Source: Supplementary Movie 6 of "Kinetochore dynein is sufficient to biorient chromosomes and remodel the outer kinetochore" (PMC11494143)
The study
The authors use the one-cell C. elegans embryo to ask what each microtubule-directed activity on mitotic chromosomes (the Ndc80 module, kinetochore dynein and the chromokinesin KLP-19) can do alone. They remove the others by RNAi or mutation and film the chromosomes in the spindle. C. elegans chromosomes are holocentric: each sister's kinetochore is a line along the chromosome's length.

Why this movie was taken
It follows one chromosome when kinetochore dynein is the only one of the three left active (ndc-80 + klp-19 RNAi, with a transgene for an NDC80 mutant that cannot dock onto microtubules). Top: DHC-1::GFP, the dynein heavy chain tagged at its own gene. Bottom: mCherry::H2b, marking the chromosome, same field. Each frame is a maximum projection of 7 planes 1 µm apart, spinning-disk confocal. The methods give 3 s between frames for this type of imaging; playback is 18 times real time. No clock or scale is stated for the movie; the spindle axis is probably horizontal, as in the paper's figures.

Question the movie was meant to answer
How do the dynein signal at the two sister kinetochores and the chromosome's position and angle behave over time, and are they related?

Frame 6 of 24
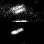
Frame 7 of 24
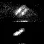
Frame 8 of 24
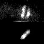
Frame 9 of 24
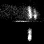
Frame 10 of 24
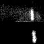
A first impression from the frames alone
Haul, then strip, then haul the other way: dynein-only motion looks like a self-limiting relay between sisters. Seen: the chromosome slides outward with dynein on both sisters, the leading sister is stripped at the end of the slide (frames 8-10), the slide brakes, then the chromosome runs back toward the sister that kept its line. That sister stays full through most of the run (frames 13-18) and is stripped only at its end (frames 19-24), while a faint line returns on the first sister. Inference: hauling alone does not strip dynein; a later step does (a change in attachment, or arrival at some place). Delayed stripping plus slow reloading could make a chromosome shuttle without Ndc80 or KLP-19. Only one and a half cycles are seen, on one chromosome, so a true oscillator is unproven.

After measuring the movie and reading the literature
Two dynein-driven runs, each ending in stripping
In one worm chromosome with only dynein on its kinetochores, one sister pulls it toward one pole and then the other sister pulls it back, each losing most of its dynein in the later part of its own run; the paper already describes and plots this, and there is little sign that dynein reloads for further rounds.

The test that the relay idea most needs cannot be run here: no other movie shows dynein, and a valid correlation of dynein with speed was not obtained. The count is one chromosome, two runs and one reversal.

With Ndc80 docking and the chromokinesin removed, only dynein works on the two kinetochores. The first reader saw the chromosome hauled one way, one sister stripped, then hauled back by the other sister, stripped late in turn.

The sequence is real. The chromosome moves right by about 17 pixels in frames 6-10 and stops. The right sister drops from 192 to 144 at frame 9 and 40 at frame 10, while the left does not fall. After about 18 seconds it runs left by about 13 pixels in frames 16-20; the left sister is at 0.97 at frame 18, 0.84 at frame 19 and 0.17 at frame 24.

Two details go against the wording. The left plateau is partly display clipping, and the paper's graph shows loss already under way in mid-run. The 'returning' right line is small, a mean of 33 against 19, and the paper's trace stays at 25-50 against a peak near 168.

Sequential capture explains this best: each kinetochore is engaged by its own pole, pulls, and loses dynein. In ten pairs the first-captured sister loses its dynein and the other does not. Arrival at a place is a poor trigger, since losses occur at scattered positions. Hauling alone does not strip: an earlier slide happened with both sisters loaded, and lateral chromosomes keep dynein until anaphase. The later step, presumably a change in attachment, is not seen.

A repeating relay is not supported. Reloading is minimal, anaphase begins at the last frame, and the authors found no consistent bounce-back in ten chromosomes. In its partial favour, Movie 5 shows out-and-back motion: one chromosome's tip comes within 7.7 pixels of the right pole's centre at frame 79 and is 27 away by frame 91. Part of that gap, about 5 pixels, is the pole moving away. Blank-slate tracks look smoother, by eye. Dynein is invisible in both.

The paper contains this result: its text, both traces in Fig. 4b and the trajectory in Fig. S3h. What remains is whether losing dynein brakes the run. Two events cannot decide that, and some pale S3i kinetochores seem to keep moving. A useful test would extend those tracks beyond stripping and align speed to half-loss.

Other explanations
1. Self-limiting relay/shuttle with reload: about 8%. For: both stops fall within about a frame of half-loss (2 of 2 runs); the reversal goes toward the loaded sister (1 of 1); Movie 5 has out-and-back motion, dynein unseen. Against: no meaningful reload in the movie or to +30 s; anaphase onset is at frame 24 (frames matched to Fig. 4b by image); authors report no consistent 'bounce back' in 10 tracked chromosomes; by eye 0 of 9 S3i tracks shows a large axial reversal, but those tracks end at stripping.
2. Stripping by arrival at a place: under 5%. Against: losses at about +6.2 and +3.1 µm here, and S3i endpoints from about -5.9 to +2.4 µm.
3. Global cell-cycle loss for the second sister: about 5%. For: its tail reaches anaphase onset. Against: loss begins about 18 s earlier; lateral chromosomes stay loaded until 0 s and fall only afterwards.
4. Whole-spindle motion: under 3%. Against: Fig. S3h is in spindle coordinates.
5. Bleaching, defocus or clipping as the cause: under 3%; clipping only flattens the plateau.

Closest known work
PMC11494143 (source, opened): same chromosome, sequence and plots; a repeating relay is not proposed. Nothing observed here is new beyond it; only the untested brake idea is left.
PMC10055418 (its preprint, passages opened): same sequence in text.
PMC5832872 (passages opened): human cells; dynein drives rapid poleward lateral movement and kinetochore dynein peaks in the prometaphase rosette then declines; no per-sister relay in the passages read.
PMC10206188 (passages opened): human cells; dynein moves captured kinetochores poleward, Ndc80-depleted kinetochores oscillate little; no per-sister dynein in the passages read.
PMC6303103, PMC5818066, PMC3030593 (abstract openings only, not opened): recruitment or stripping of kinetochore dynein components.

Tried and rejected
A loosely bounded two-line fit swapped sister labels; its velocity-versus-asymmetry correlations (near 0 at zero lag) were discarded and not replaced, so the cross-correlation the reader asked for has not been done validly. The bounded fit is uncertain in frames 1-3 and 20-23. The rightmost-object tracker in Movie 5 failed when the chromosome touched the mass; a tip-to-pole gap measure replaced it but may read a neighbour's edge after about frame 90. Kymographs of Movies 5 and 2 were judged by eye, not counted. Needed but not possible with these files: DHC-1 in many chromosomes past stripping, with poles marked.

